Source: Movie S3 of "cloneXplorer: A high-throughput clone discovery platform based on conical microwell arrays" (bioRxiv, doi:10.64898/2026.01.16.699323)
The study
The authors build an instrument that combines an incubator, a microscope and a cell picker. It images cells held in arrays of small conical microwells over days, so that chosen cells can be picked out and grown further.

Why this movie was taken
It illustrates the image analysis, in which software outlines the cells at each timepoint and the cell count over time is used to calculate a rate of change for each microwell. One microwell loaded with a single K562 cell (a human leukaemia line) is followed. Both panels show the same brightfield (transmitted light) view, with no fluorescence: left, the plain image ("Brightfield"); right, the same image with the software's segmentation masks drawn as red outlines ("Annotated"). The bright disc is the microwell bottom, designed to be about 65 µm across; the sloping walls around it look dark. Images were taken about every 4 h for 56 h; the number at top left is the time in hours. There is no scale bar.

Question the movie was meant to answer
What happens to the contents of this microwell over time, and how well do the software's outlines match the cells?

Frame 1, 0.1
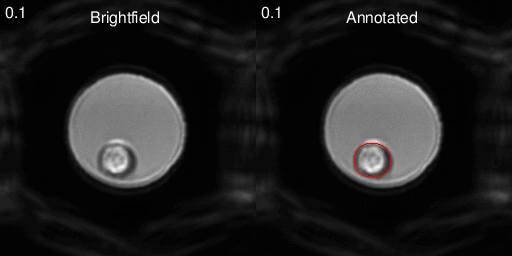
A single K562 cell has settled on the floor of the microwell, and everything that grows here should descend from it. K562 is a chronic myeloid leukaemia line in which the BCR-ABL1 fusion kinase keeps growth and survival signalling switched on, so the cells proliferate in suspension without needing to attach. In ordinary culture they double roughly once a day, so a healthy founder could pass through two or more cell cycles in 56 h, although lone cells vary and some stall or die. The movie tests whether this one divides, and whether its progeny can be counted as they crowd together, since the sloping walls should keep them on the floor.

The cell is round, as expected for a non-adherent cell, and lies near one edge of the floor with no neighbour. Scaled to the designed 65 µm floor, it is about 20 µm across, large but plausible for K562. Its smooth, unbroken border and lack of blebs or debris suggest it is intact. The bright, mottled centre and dark rim come mainly from the cell refracting light like a lens, so they do not reveal the nucleus or cell-cycle stage. The software draws one outline, close to the outer dark rim, giving the correct count of one.

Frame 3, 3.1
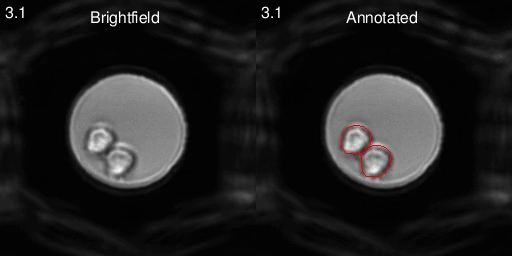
The founder has divided. Two similar cells lay side by side by 1.6 h, so it was probably in late G2 or already in mitosis at the start, which fits its large size and round shape. Each daughter's outline is about 0.8 times the founder's diameter (roughly 16–17 µm against 20 µm), as expected if one sphere splits into two of equal volume. That argues against a second cell having drifted in, although cytokinesis itself fell between images.

By 3.1 h the sisters have shifted around each other but still touch. Both are less evenly round, and the one nearer the well edge tapers toward it, with small bumps at its tip. This probably reflects the cortex relaxing after mitosis, with some blebbing or protrusive activity. A lingering midbody bridge could help hold them together, but none is resolved.

The software correctly counts two and separates the sisters at their contact, though it leaves out the small bumps.

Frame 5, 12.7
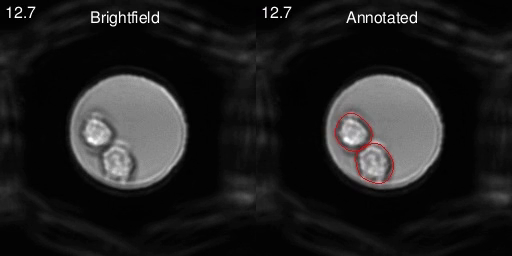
The two sisters are in interphase and probably growing, rebuilding the mass that division halved. Neither divides by 12.7 h, as expected if each must pass through G1 and replicate its DNA first. Both outlines are about a fifth wider than at 3.1 h, but the gain is uneven: the average goes from about 17 to 17.5 µm by 7.9 h, then to about 21 µm by 12.7 h. If the cells stayed spherical, the second step would mean nearly 70% more volume in under 5 h, too fast for growth alone in cells that double about once a day. Growth supported by BCR-ABL1 signalling probably contributes, with flattening, projections or optical halo adding the rest.

The sister near the well edge loses its taper by 7.9 h and becomes broad and angular, then elongates toward the edge again with short projections. Their return so long after division weakens my earlier idea of post-mitotic relaxation and points to ongoing cortical activity. The sisters stay close together, and neither shows signs of death.

The count stays correctly at two. The outlines now take in most of the projections but also some optical halo, especially around the other sister, so outline area overstates cell size.

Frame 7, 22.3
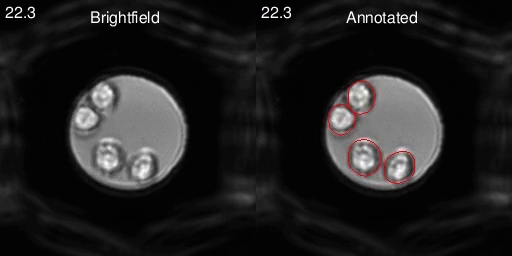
Both sisters have completed a second round of division, taking the clone from two cells to four. They were still undivided at 17.5 h, with little further gain in outline size since 12.7 h, so both divisions fall between 17.5 and 22.3 h. With the founder's division before 1.6 h, each cycle lasted roughly 16–22 h, brisk for K562. Sisters often share cycle timing: in another suspension leukaemia line, MOLM-13, sister cycles differed by only 2.3 h on average and were strongly correlated (PMC6303304). Inheriting similar amounts of cell-cycle regulators could explain this near-synchrony, although sampling hides gaps of a few hours.

The four cells form two pairs, probably new sisters, but their parentage and cytokinesis were not captured. Most outlines are about 0.8 times the parental diameter, again consistent with volume halving; one is larger, partly from halo. Faint material between the upper pair could be projections or a bridge remnant.

The software correctly counts four, but includes halo and omits some of that material. No cell looks to be dying.

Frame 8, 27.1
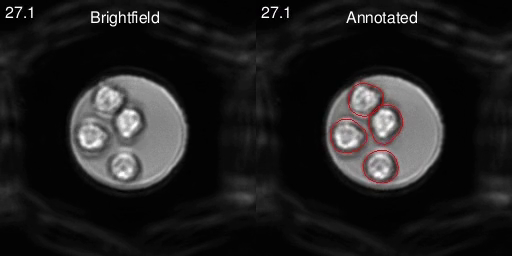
The four granddaughters are back in interphase and appear to be growing; none has divided or shows signs of dying, as expected only about 5–10 h after their births. Average outline diameter has risen from roughly 17 to 19 µm, and the bright bodies of the smallest pair at 22.3 h have no equally small counterpart now. Halo inflates these sizes, and the largest earlier outline has no clearly larger successor, so growth may be uneven.

The cells have also rearranged: one now lies near the middle of the floor, touching the uppermost cell. These two could still be the earlier upper pair after turning about each other, or members of different pairs. No other two cells touch, so at least one of the earlier pairs has come apart. Any bridge between those sisters has probably been severed, which fits weakly adherent cells. Their paths were not captured, so sisters can no longer be matched with confidence, and active crawling cannot be told from passive drift. Three cells are angular or tapered, probably from renewed cortical activity, while the lowest stays round.

The software correctly counts four and separates the two closest neighbours, but its outlines still include dark rim and halo.

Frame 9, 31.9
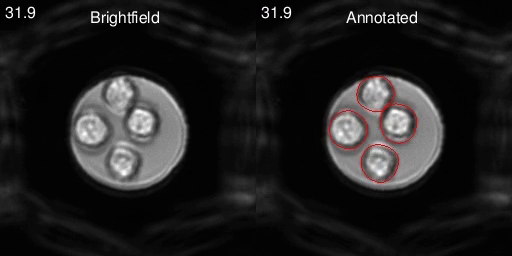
The four cells remain undivided and are probably still growing through interphase, about 10–14 h after their births between 17.5 and 22.3 h. Average outline diameter rises from roughly 19 to 21 µm, and the bright body of the cell at the left wall also enlarges, so halo probably does not explain all the gain. If they match their mothers' 16–22 h cycles, they may be in S phase or G2, but brightfield cannot show DNA content.

The cortex keeps remodelling: the left and central cells have lost their tapered ends and become rounder, while the uppermost has elongated between the wall and its neighbour. Because such shapes have come and gone before, rounding alone does not indicate mitosis. The cells have shifted only modestly, and none shows signs of dying.

The software correctly counts four, but includes halo and trims the uppermost cell's faint inner tip, so its area is not a clean measure of growth.

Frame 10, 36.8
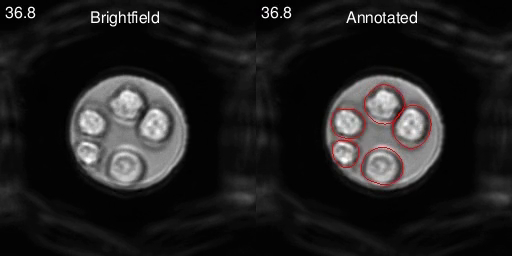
The clone has gone from four cells to five because one granddaughter has divided, most likely the cell by the left wall. Two smaller cells now lie there, outlined at about 18 and 15 µm, and their combined volume roughly matches that of the former 21 µm cell. The mismatch suggests a mildly unequal split, although halo or wall cropping could exaggerate it. Cytokinesis fell between images. Given its birth between 17.5 and 22.3 h, this cell's cycle lasted about 10–19 h.

The other three have not divided but look slightly larger, at about 21–22 µm, so the clone is losing the synchrony of the previous round, as expected when variable G1 lengths accumulate. The lowest cell has become smooth, round and paler with a ring-like interior; it may be rounding and swelling for mitosis, though a focus change or early damage could look similar. The uppermost has left the wall and its border is lumpy, probably from cortical activity.

The software correctly counts five and separates the new pair, still including halo.

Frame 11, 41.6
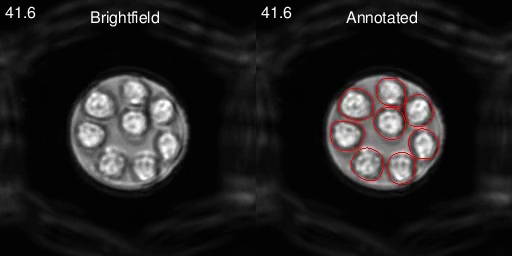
The three granddaughters still undivided at 36.8 h have now divided, completing the clone's third round and taking it from five cells to eight. All four granddaughters divided between 31.9 and 41.6 h, so synchrony has loosened only modestly. These three cycles lasted about 14–24 h, and eight intact cells means no visible loss so far.

All the outlines are about 16–18 µm, close to the size expected if parents of about 22 µm halve in volume. The pale, ringed lowest cell has probably produced the two cells now near its position, which favours mitotic rounding over damage. By position, the two cells along the left wall are probably the earlier-born pair after several hours of growth. Their outlines now nearly match, at about 18 µm each, although one still has a narrower bright body. The smaller sister may have grown faster, or wall cropping or focus may have exaggerated the earlier mismatch. One lower cell has an uneven cap on the side facing the well centre, where cells here often show an optical arc, so it is not clearly a bleb or projection.

The software correctly counts eight and separates even close neighbours, although its outlines still include halo.

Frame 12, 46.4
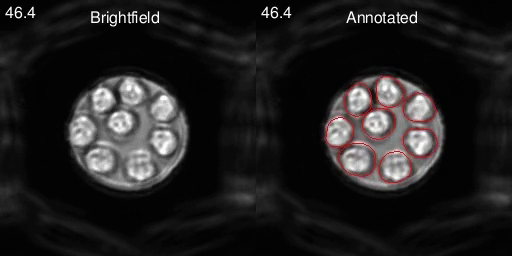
The clone stays at eight cells, and most are probably in interphase after its third round of division. Six cells are only about 5–10 h old and the earlier-born pair about 10–14 h, so a pause fits the cycle lengths seen so far. Growth cannot be resolved in this interval: average outline diameter is about 17 µm at both times, unlike the clear gain after the second round. The lowest-left cell does reach about 19–20 µm and could be one of the older pair. Wall clipping and closer packing may hide a modest gain in the others.

Seven cells ring the floor around one inner cell, but their neighbours and spacing have shifted. The ring may have partly rotated, although images this far apart cannot prove it or separate crawling from drift. One cell tapers toward the wall, probably from cortical activity. The lowest carries a lobed cap on its inward side, but cells have shown a bright optical arc in that place since the start, so the cap need not be a protrusion. No cell looks to be dying.

The software correctly counts eight. The outlines now cover over half the floor, so another full round would crowd it; halo inflates the lowest-left outline, and wall contact makes the leftmost boundary uncertain.

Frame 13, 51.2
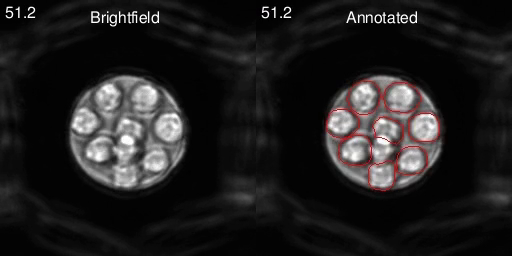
The clone may have begun its fourth round of division, going from eight cells to nine, but this rests on one doubtful body. Seven cells still ring the floor and one lies inside, as before; the new body sits between that inner cell and the lowest ring cell, forming a tight column of three. The inner and lowest cells have the smaller outlines, about 14 and 16 µm against 17–18.5 µm for the others. Two of the three in the column could be new daughters, but which two, and from which mother, is not captured. One of the pair born before 36.8 h is the likelier mother, since its cycle would be about 10–19 h, against 5–14 h for the later-born cells.

The very bright spot where the upper two meet is probably light focused through overlapping cells as the floor fills. A bleb, a dying fragment or a bright gap between neighbours could look similar. The other cells look intact.

The software draws only eight outlines and gives the new body none of its own; it is merely bordered by its neighbours' outlines. If the body is a cell, this is the first undercount. The inner cell's outline is clipped into an angular shape at the bright spot, so areas in the column are least reliable.

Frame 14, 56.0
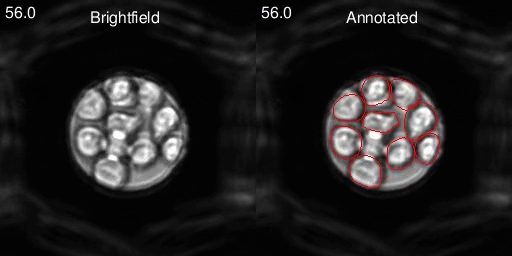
The clone has probably gained another cell in a staggered fourth round of division: ten bodies can now be made out against nine at 51.2 h, and the software's own count rises from eight to nine. A small, narrow cell, outlined at about 15 µm, lies against the right wall beside a larger one that tapers toward it. It could be a new daughter, but rearrangement hides its mother. The lowest cell is smooth and pale, with a band across it that could be a metaphase plate, though brightfield cannot confirm this.

Most cells are 14–24 h old, so more divisions should be due. Counting from the two-cell stage, nine or ten cells by 56 h means doubling about once a day, typical of K562. There is no clear sign of death.

The indistinct body in the central column persists from 51.2 h, so it is not a passing flicker. It has bright spots where it meets the cells above and below, and fainter ones at its sides, which favours light focused at crowded contacts over a dying fragment. The cell above it is now stretched sideways. The software again leaves this body without an outline, so crowding probably makes it undercount by one, unless the body is only a bright gap.

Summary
A single K562 cell founded a small clone that grew by repeated cycles of interphase growth and division, with no clear cell death. K562 is known to proliferate without attachment because BCR-ABL1 sustains growth and survival signalling; the movie shows the proliferation but not that signalling. The founder divided before 1.6 h, so it was probably already in late G2 or mitosis when imaging began. Its daughters enlarged and both divided between 17.5 and 22.3 h, giving four cells. These regrew, and one divided by 36.8 h and the other three by 41.6 h, giving eight. New daughters were generally smaller than their mothers, roughly as expected when volume halves. The first two generations then clearly enlarged, whereas the eight showed no measurable average gain between 41.6 and 46.4 h. A staggered fourth round may have begun by 51.2 h and probably had by 56.0 h, when nine or ten bodies were present. From the two-cell stage, this means doubling about every 23–25 h. Throughout, cells changed shape and neighbours while staying on the well floor, which became crowded.

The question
The movie answers the first part clearly up to eight cells and partly thereafter. The lone cell at 0.1 h becomes two, four (22.3 to 31.9 h), five (36.8 h) and eight (41.6 and 46.4 h). Cytokinesis always fell between images, so divisions are inferred from count and size. The outlines give the right count through 46.4 h and separate touching cells, but often include optical halo or trim projections, making counts more reliable than areas. Crowding then distorts outlines in the central column. The software draws eight at 51.2 h and nine at 56.0 h, each time leaving out an indistinct body there that is probably a ninth, then a tenth, cell but could instead be a bright gap. This one well cannot establish general accuracy.

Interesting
First, related cells divided close together: both daughters within one 4.8 h interval, and all four granddaughters within about 10 h. Sister cycles are also strongly correlated in MOLM-13, another suspension leukaemia line (PMC6303304). Inherited regulators or the shared environment could align them. The timing is clear, the cause unknown. Imaging every few minutes with a FUCCI cell-cycle reporter, comparing relatives with unrelated cells sharing a well, would separate these.

Second, the lowest cell became smooth, pale and ringed at 36.8 h, and two smaller cells lay near its position by 41.6 h. Another lowest cell at 56.0 h is pale with a band, possibly a metaphase plate. This look may mark mitosis without labels; confidence is moderate for the first and low for the second. A histone H2B reporter would test it.

Third, interphase cells repeatedly tapered, rounded and changed neighbours. Active cortical remodelling is likely for shape; crawling is much less certain, and caps facing the well centre may be optical arcs. Fast imaging of an actin reporter, with myosin or Arp2/3 inhibitors and fixed cells as drift controls, would distinguish them.

